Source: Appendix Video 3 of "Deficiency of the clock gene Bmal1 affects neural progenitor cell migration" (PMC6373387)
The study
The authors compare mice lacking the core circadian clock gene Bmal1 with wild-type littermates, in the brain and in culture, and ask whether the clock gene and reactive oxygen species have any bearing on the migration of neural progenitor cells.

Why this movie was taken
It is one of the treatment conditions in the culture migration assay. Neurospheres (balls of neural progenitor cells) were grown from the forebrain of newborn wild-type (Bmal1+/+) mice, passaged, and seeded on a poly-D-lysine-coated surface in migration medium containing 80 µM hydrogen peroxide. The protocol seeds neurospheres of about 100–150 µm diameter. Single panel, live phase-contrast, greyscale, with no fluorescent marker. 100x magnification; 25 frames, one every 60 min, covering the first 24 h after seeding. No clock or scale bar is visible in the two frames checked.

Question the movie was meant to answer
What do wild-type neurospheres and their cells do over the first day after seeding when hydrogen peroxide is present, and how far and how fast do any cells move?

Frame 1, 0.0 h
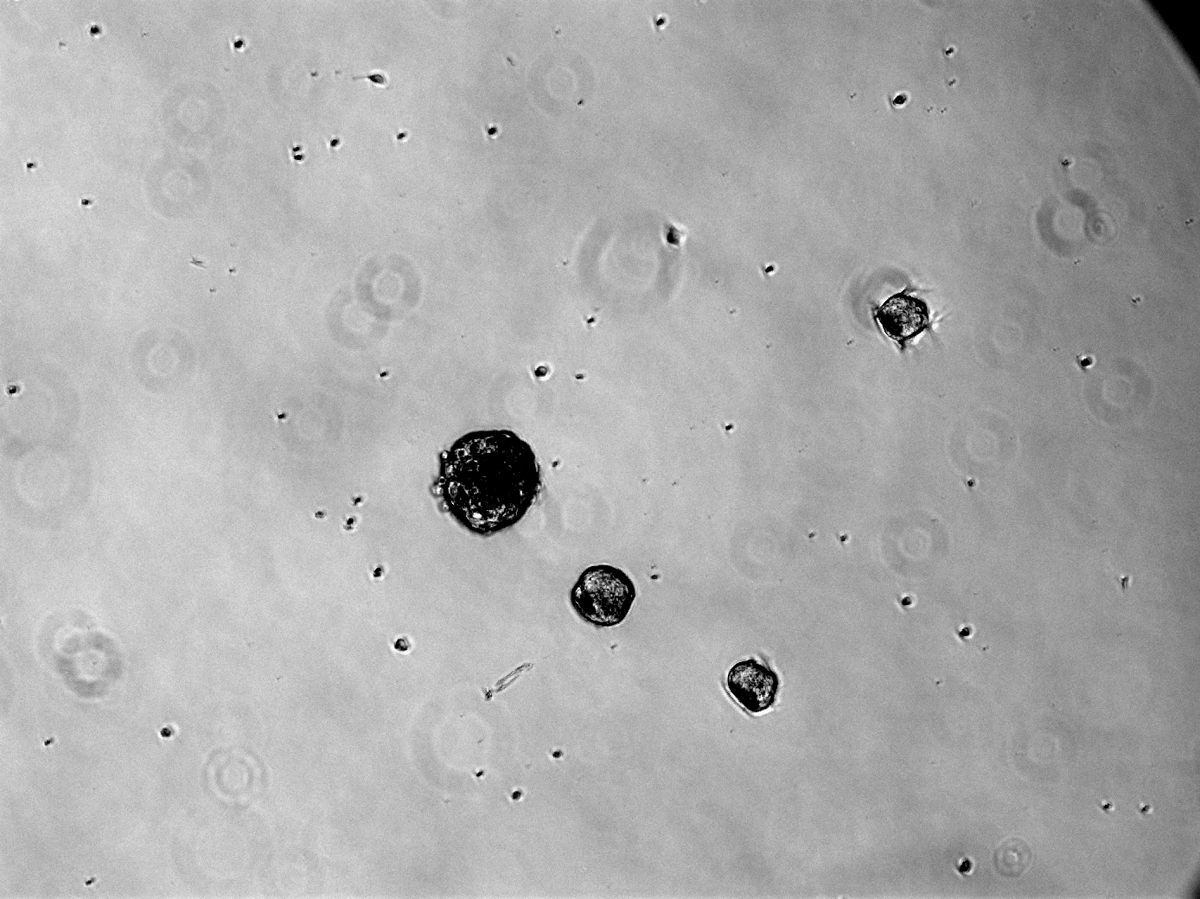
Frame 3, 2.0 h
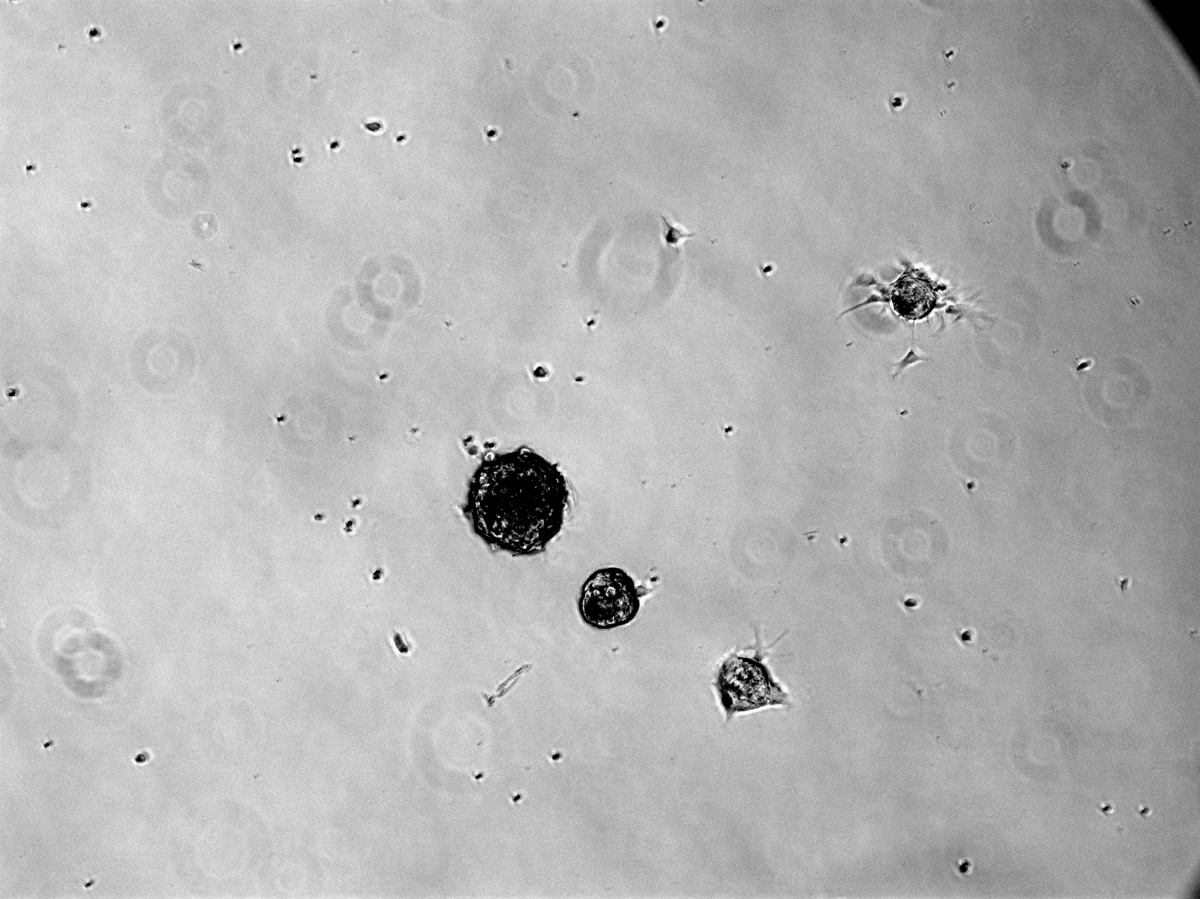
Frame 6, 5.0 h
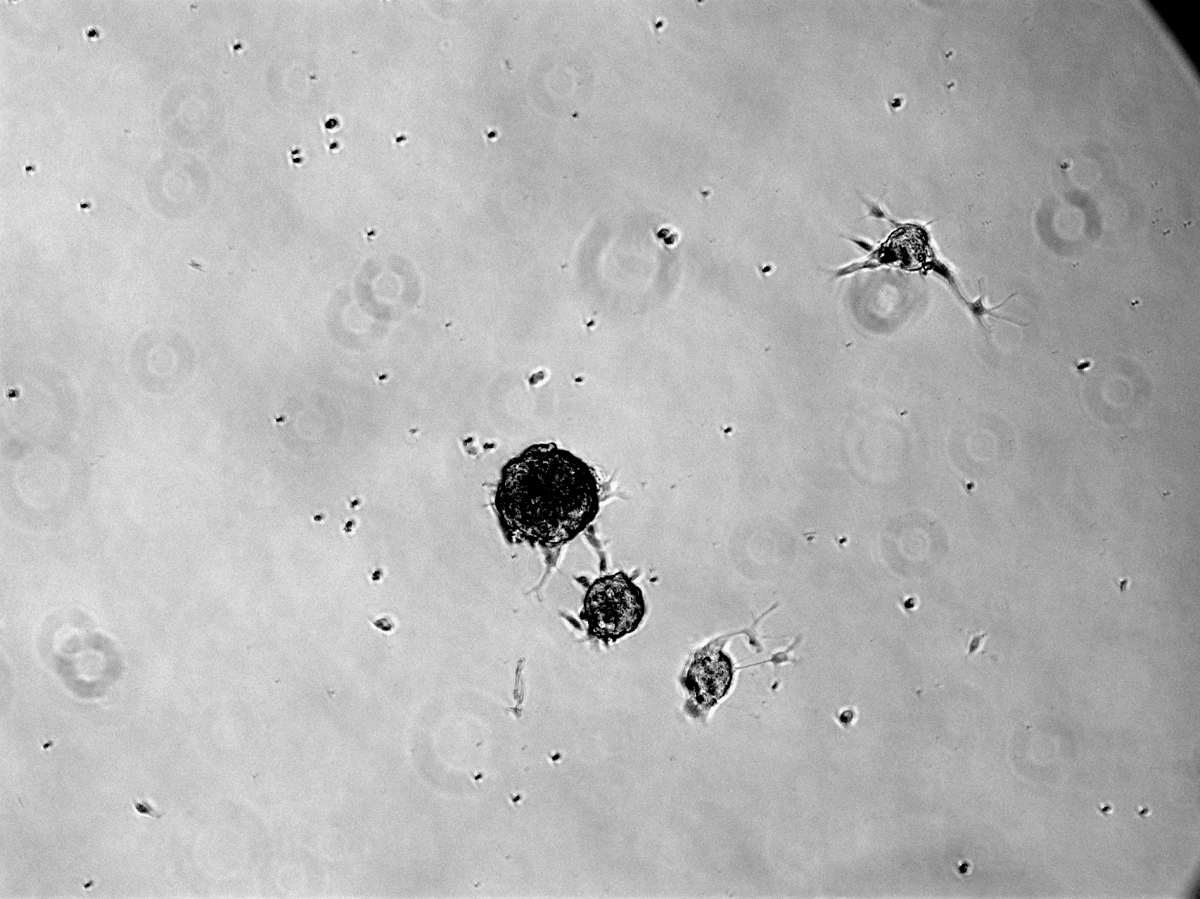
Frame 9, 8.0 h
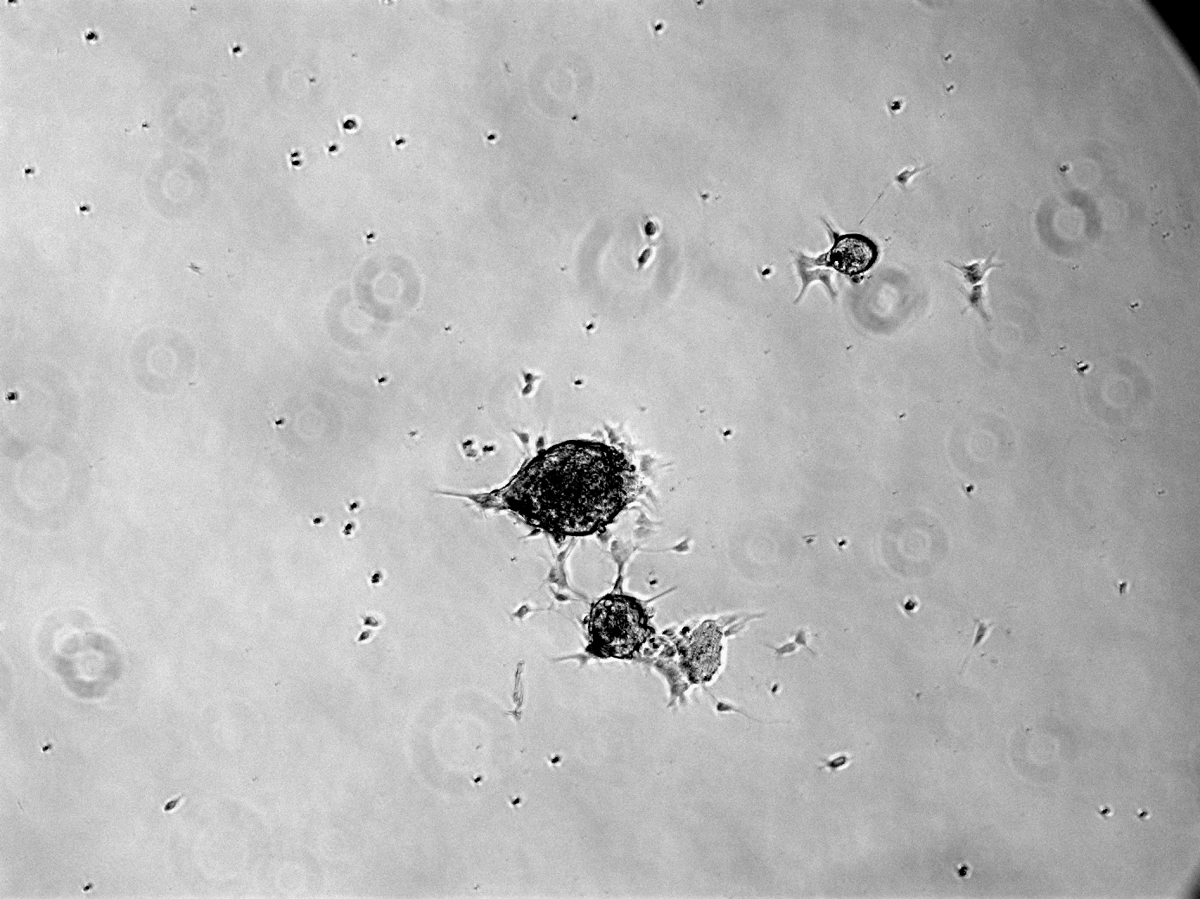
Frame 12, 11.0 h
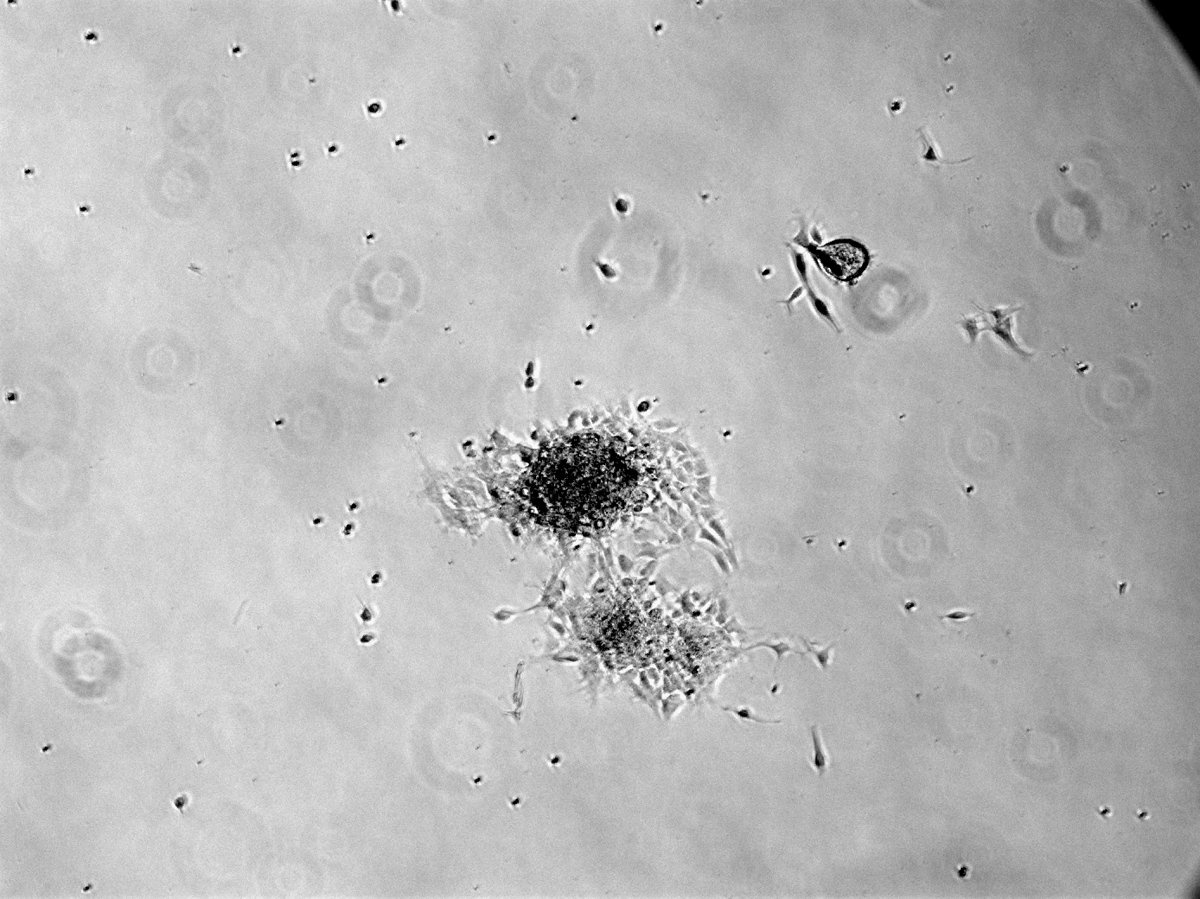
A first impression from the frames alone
The largest sphere travels as a unit in one persistent direction for about 8 h, then stops once it spreads. Seen: the sphere moves by most of its own diameter (about 0.8 by eye) between 0 and 8 h, almost always toward the same side, while fixed debris stays put. By 6-8 h it has a fan of cells on the leading side and a tapering tail behind, and after 10-11 h its core barely moves. The notes mention only an early shift, perhaps rolling. Inference: the cohesive ball may be polarised and crawl as a single body before cells disperse, with spreading on all sides cancelling the net traction. Displacement starts before large protrusions are visible, so fine basal protrusions, rolling, or slow convection acting on a weakly attached ball are alternatives. Scoring only cells leaving the sphere would miss this motion and would bias distances measured from the seeding position.

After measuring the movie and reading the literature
Balls of neural cells shift before spreading
Seven of 15 tracked balls of mouse neural progenitors shifted across the dish by at least half their own width in the first hours after seeding, including the largest one in this movie (about 0.1 mm in 8 hours, then still); this also happens without peroxide, its cause is untested, and moving neurospheres were already reported.

What is missing comes first: nothing here tests the cause. There are no killed spheres, beads, surface labels, basal views or traction maps, and hourly frames do not let me separate rolling from sliding. The one available test of polarity came out against the proposed mechanism.

What is seen is sound. In the peroxide-treated wild-type movie, after registration on debris, the largest neurosphere moves 84 px from 0 to 8 h, 0.82 of its diameter, about 106 um by the Fig. 6c bar. The path is straight (0.86; P = 0.0012 against random directions). The rear edge advances 71 px and the front 92 px, so this is mainly translation. From 10 to 24 h the core stays within a few pixels.

Is it general? I tracked 15 spheres in four movies. Seven shifted by at least half a diameter: 3 of 4 here, 1 of 3 in untreated wild type, 0 of 4 in untreated knockout and 3 of 4 in catalase-treated knockout. Shifting is therefore common and does not need peroxide. Persistence is rarer: 3 of 15, one after correction for multiple tests. The untreated wild-type mover looped, 172 px of path for 33 px net. The largest sphere did not travel in any of the three other movies (0.14 to 0.29 of a diameter).

Why do they move? Different directions within one field exclude a common flow, and close-ups show spheres with attached protrusions leaving cells behind. I infer cell-driven motion, about 65%. But 44 um of the largest sphere's travel came in the first 2 h, before large protrusions, so rolling or local convection may account for it. Around moving spheres, visible protrusions and cells lay more often behind than ahead of the next step (mean cosine -0.32, 67 steps). The measure counts shed cells and has no positive control, but it gives no support to a leading fan pulling the ball.

Does spreading stop it? In the largest sphere the two coincide, without a significant correlation (P = 0.13). Elsewhere two spheres slowed or stopped hours before flattening, and the untreated wild-type largest sphere moved more as it spread. The causal claim is untested and inconsistent.

The passages and figures read (Figs 4 and 6) do not report whole-sphere travel. Whether it biases their distances depends on a perimeter definition they do not give. Motile neurospheres are already described, CNS-derived ones included (PMC10557225). What remains new is a count and one clear track: a caution for the assay, of modest interest.

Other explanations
1. Rolling of a loose ball (about 35% as contributor, chiefly 0-2 h). For: large early steps without visible large protrusions; rim nodules at left at 0 h, at top by 3-4 h. Against: nothing decisive; texture-rotation test uninformative, since near-static spheres mostly correlate at only about 0.3-0.6 (one bright knockout sphere 0.6-0.8).
2. Local convection or vibration acting on tall loose balls (about 15%, chiefly early). Against: differing directions within a field, including the first step. Uniform flow or stage drift <5%: measured and removed.
3. Pull by bridges or neighbours (about 15%). Largest sphere travels at 5 deg with its neighbour at about 45 deg; the third sphere does move toward the second.
4. Shape change alone (<5%): rear edge advances 71 px.
5. Peroxide-specific (<5% on present evidence): 1 of 3 untreated wild-type and 3 of 4 catalase-treated knockout spheres also shift; one movie per condition cannot test rates.

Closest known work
Nearest opened: PMC10557225 (by keyword). Time-lapse of mouse enteric neurospheres: motile and able to fuse, 'in common with CNS-derived neurospheres'. Same: whole neurospheres move. Left as new: only the numbers for postnatal forebrain spheres on poly-D-lysine (7 of 15 shifting) and a single persistent track that ends; not a new behaviour.
PMC12442610 (opened by keyword): breast cancer spheroids; centre-of-mass displacement of aggregates, RAB5A spheroids more motile at larger ligand spacing where wetting was hindered. Differs: cells and engineered substrate.
PMC10483614 (opened by keyword): cancer clusters migrate toward each other in 3D. Differs: attraction, 3D.
PMC4779939 (opened by keyword): SVZ neurospheres on poly-D-lysine, 8 h, scored by area; no whole-sphere travel in passages seen.
PMC3367915, PMC13248798: search abstract openings only, not opened. 'Running spheroid' work is recalled from memory; search a check did not return it.

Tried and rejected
Leading-side protrusion as driver: against (mean cosine -0.32, 67 steps). Arrest caused by spreading: not supported consistently. Larger spheres move more: no (Spearman size vs net -0.23, P=0.41; vs net/diameter -0.46, P=0.09). Peroxide specificity: not supported. Movement toward nearest neighbour: not for the largest sphere. Rolling test by texture: uninformative. Stage drift: measured and removed; the earlier 4 px debris matching failed after about 5 h. Area growth as a marker of spreading was unreliable (triggered early by shape change and lost at merging), so flattening times are by eye. Many tracks end at 5-7 h when spheres merge or spread, so the knockout movie's 0 of 4 rests on 5-8 h and is not evidence of a genotype effect.

